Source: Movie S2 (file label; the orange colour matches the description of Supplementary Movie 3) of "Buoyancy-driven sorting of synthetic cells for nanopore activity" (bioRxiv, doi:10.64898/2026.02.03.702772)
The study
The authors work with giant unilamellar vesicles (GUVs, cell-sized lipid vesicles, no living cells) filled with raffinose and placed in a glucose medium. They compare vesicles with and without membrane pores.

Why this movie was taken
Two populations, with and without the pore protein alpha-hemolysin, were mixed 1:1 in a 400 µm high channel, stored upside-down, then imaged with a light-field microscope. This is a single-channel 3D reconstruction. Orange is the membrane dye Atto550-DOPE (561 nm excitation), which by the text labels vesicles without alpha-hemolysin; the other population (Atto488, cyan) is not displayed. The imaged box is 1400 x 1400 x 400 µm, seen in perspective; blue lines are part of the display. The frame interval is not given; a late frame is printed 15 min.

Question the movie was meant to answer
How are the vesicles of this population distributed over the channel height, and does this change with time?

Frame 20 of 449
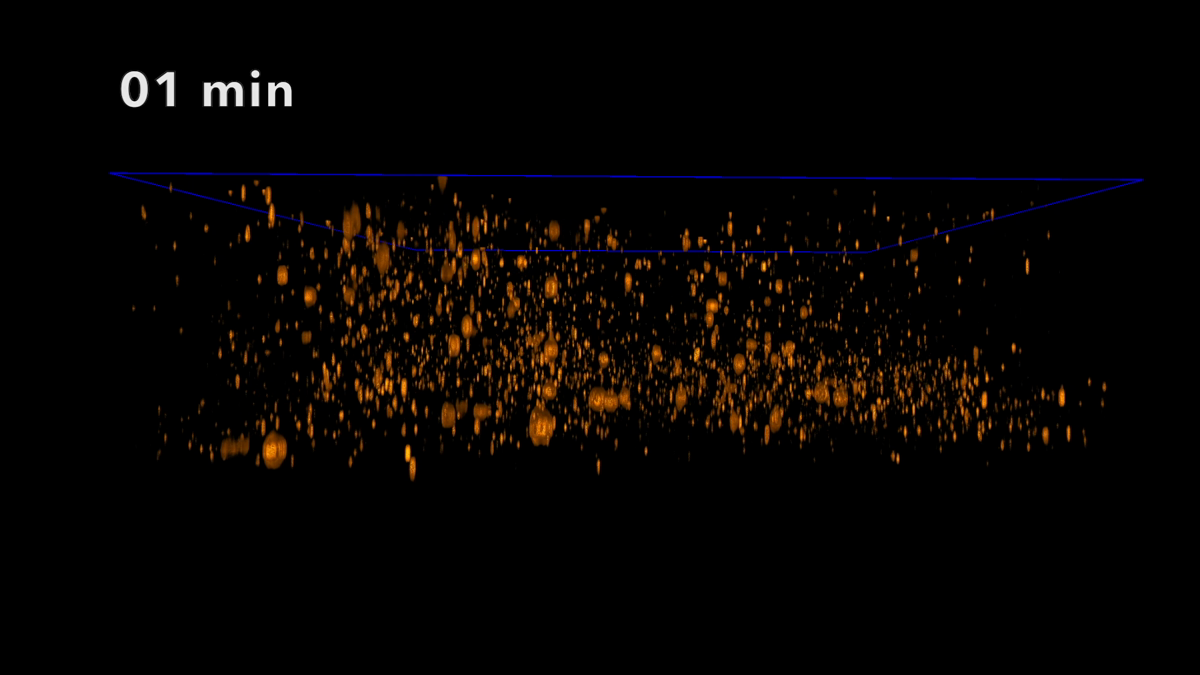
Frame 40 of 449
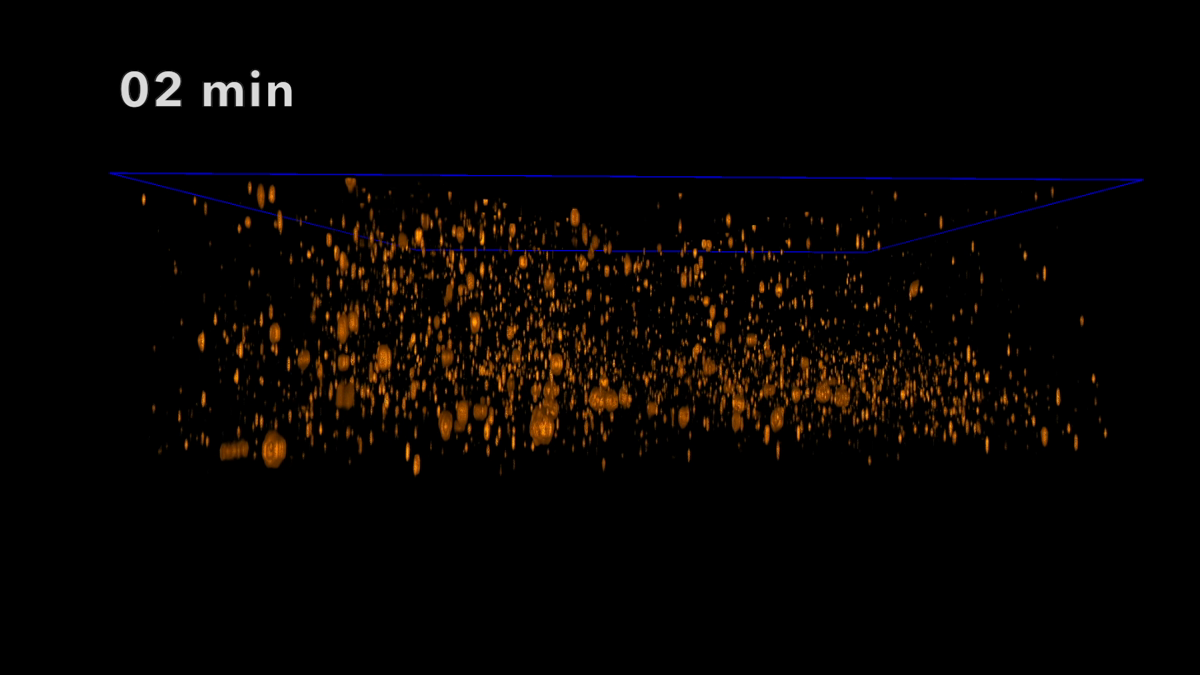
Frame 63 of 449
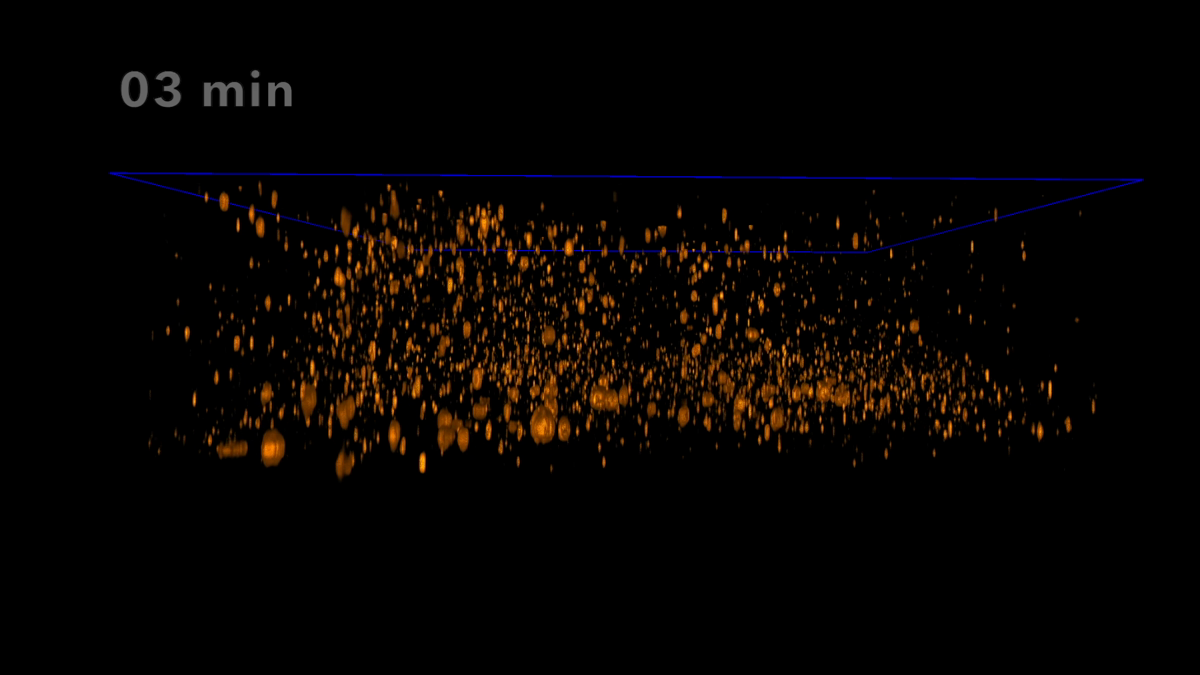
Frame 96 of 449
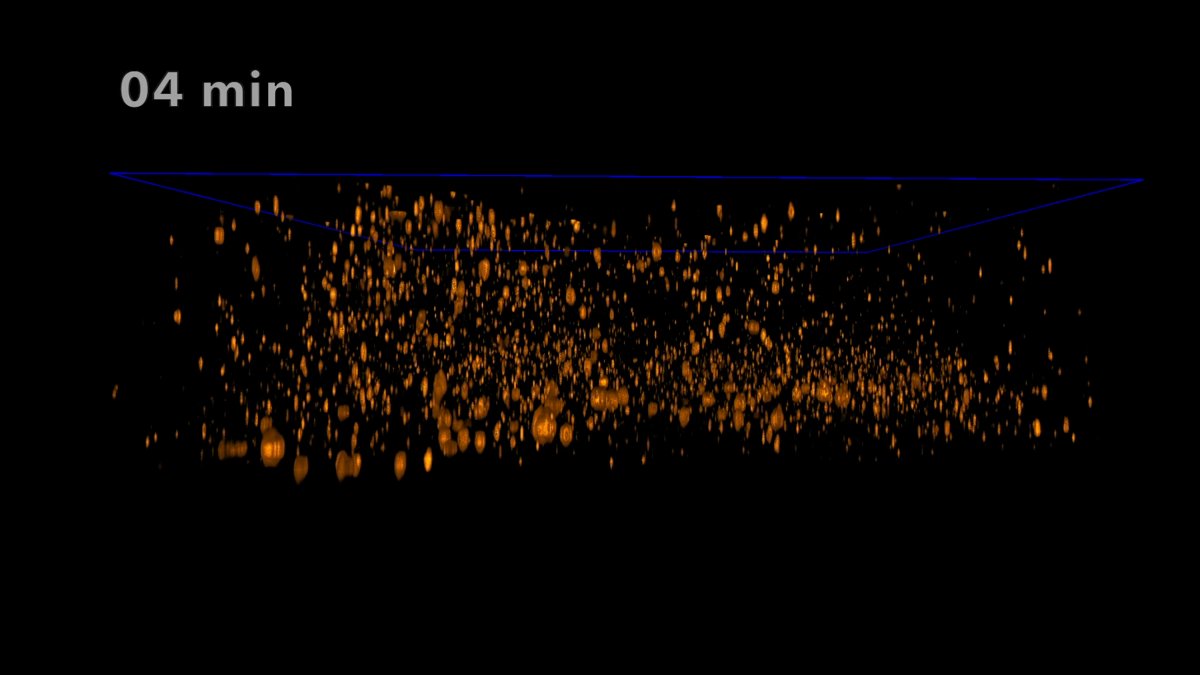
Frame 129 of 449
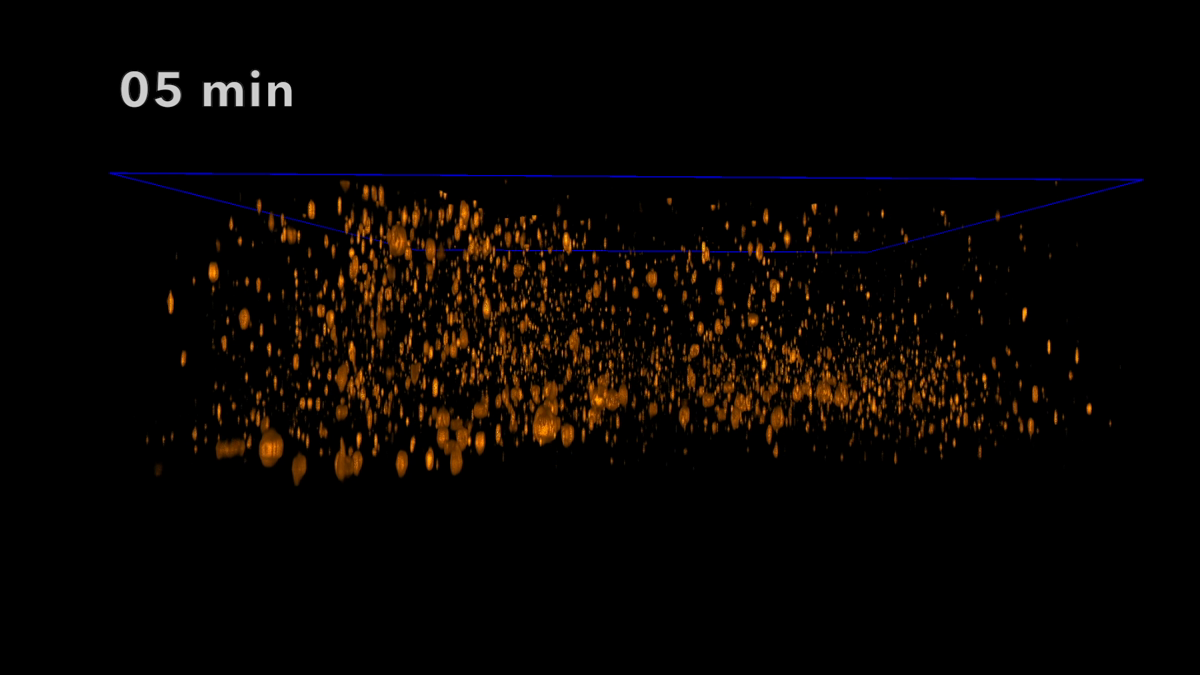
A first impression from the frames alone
Later large vesicles sink at about a quarter or less of the first wave's pace, yet each holds a nearly constant speed. Seen: the first large vesicles cross most of the channel in about 40-50 frames. The late arrival and the large smooth vesicle look comparably large but need well over 200 frames for a similar or shorter path. The clock advances evenly, so this is not a playback change. Known: a sealed vesicle with fixed density excess should sink at a speed set by radius squared. Inference: steady sugar leakage should slow each vesicle during its fall, and the near-constant pace argues against this. A raised medium density (for example raffinose released from the pore-bearing partners), counterflow in a denser crowd, or early departure of the best-loaded vesicles would fit better. Perspective and overlapping groups could add to the difference but probably do not explain all of it.

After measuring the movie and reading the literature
Late big vesicles sink slowly: probably mostly sorting
In a channel turned over so that sugar-filled vesicles fall, large bodies tracked after the first three minutes sink about three to five times slower than similarly large early ones, probably because the fast ones have already gone and the slow ones carry little excess weight or are clumps, although the cause was not tested directly.

Giant vesicles filled with heavy sugar should sink in lighter sugar at a speed set by radius squared and density excess. The first reader saw later large vesicles sink at a quarter of the early pace, each at nearly constant speed.

What limits this study comes first. True radius and content cannot be read from a rendered light-field movie, no orange-only run was filmed, and a single release from the displayed ceiling fails: late bodies trace back to the ceiling minutes after the start. The cause is therefore untested.

The slow pace is seen. In 30 tracks, median speed falls from 2.98 um/s in the first half minute to 0.89 and then 0.66, while apparent size stays flat. Speed per radius squared of 11 of 13 bodies starting after 195 s lies below the entire early range; 2 of 13 lie inside it. The drop is about 4.5-fold, and 3-fold if depth is chosen against it. One slow large body in the repeat Movie S4 agrees. Constancy is weaker: 10 of 16 late tracks stay within 20 %, 4 slow, 2 speed up; all 14 early tracks slow, by a median 19 %. Drag near the floor is a known contributor (PMC3708946).

Is this the medium or the vesicles? If a shared slowing explained the trend, each body should slow during its own fall. In 9 of 9 long late tracks it slows less than predicted. Small orange vesicles in the crowd do not slow, and cyan tracers show currents of at most 0.17 px/s. Against this, the first wave slows about as a shared decline would predict, so an early, brief medium change is not fully excluded.

I favour sorting, at about 0.6: what remains high late is what falls slowly. Speed across tracks falls nearly as one over time. Because apparent size does not account for it, the slow bodies would need less excess weight or be clumps. #24 and #33 show signs of clumping; #28 looks single. The fit needs a start above the displayed ceiling; bodies do enter cut off at the top, and late detachment or inflow probably adds. Constant speed does not exclude sugar lost before the fall.

The source paper already assumes constant Stokes speeds, varied radii and one density, and plots rare high pore-free vesicles in Fig. 3d and S6. Uneven vesicle content is known. What is left is a scatter of speed per apparent size in one recording: a largely ordinary selection effect, with a caution about assuming one density.

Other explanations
1. Medium made denser by raffinose from porous partners (0.08). For: exponential fits across tracks; first-wave tracks slow at about the shared rate. Against: 9 of 9 long late tracks slow less than predicted; small orange vesicles in the crowd speed up, 0.00 to +0.15 px/s. A change confined to the first two minutes is not excluded by the within-track test, only by the two late bodies still in the early range (one of them unsteady) and the small vesicles.
2. Upward counterflow in the crowd (0.05). Against: cyan tracers move at no more than 0.17 px/s anywhere; at x250-420 they go from -0.03 to +0.06 px/s, i.e. slightly upward at first and downward later. For: at the sparse left edge (x60-250) the drift is upward, -0.17 to -0.05. Too small for a deficit of 1-1.5 px/s. Cyan vesicles are not proven neutral.
3. Late bodies are mainly clusters or multi-vesicle bodies (0.17). For: #24, #33, and the S4 body at its birth. Against: #28 and the later S4 body look smooth. Not resolved at this resolution.
4. Leakage during the fall (0.05 as main cause). For: 4 of 16 late tracks lose over 20 %. Against: median ratio 0.94. Earlier loss or leakage slower than about half an hour is not excluded, so constancy does not refute leakage as the reader thought.
5. Perspective or blur alone (0.05). Against: 3-fold in the worst depth case, 4.7-5.2-fold after removing assumed blur. For: many late bodies are only 9-13 px wide, close to the detector floor.

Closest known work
Nearest: PMC3708946 (opened): single giant vesicles sinking with a density difference of 35 kg/m3, measured and simulated (six best series); same physics, matches theory far from the wall, slows near it. No populations, no slow outliers. 
10.64898/2026.02.03.702772 (source, opened): same system and constant-speed model with uniform density; no tracks.
PMC13266705 (opened): states that many GUV methods suffer leakage and uneven content, and measures content per vesicle; emulsion-made vesicles, no sinking.
PMC10127275 (not opened, abstract): encapsulation 11.4 +/- 6.8 %.
Left as new: only a descriptive scatter of speed per apparent size among 30 tracked pore-free bodies in one recording, plus one body in a repeat. Searches in checks found no such scatter in print.

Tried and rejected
Playback change: even clock. One release from the displayed ceiling: failed, back-extrapolated times are -62 to 0 s for most of the first wave but 128-210 s for #24 and 318-394 s for #33. Double label: cyan at #33 21.6 against 10.5 +/- 16.6 nearby, at #24 20.9 against 25.5 +/- 25.2; not conclusive. Same-time link of speed with distance fallen: 0.44, the sign sorting predicts, depth uncertain. Absolute Stokes check with the paper's densities: even early bodies are below the predicted curve for their apparent radius (a check plot), so apparent radii are too large or the excess is below the nominal value. My earlier statement that one same-time pair rules out any shared medium change was too strong and is replaced by the within-track test.

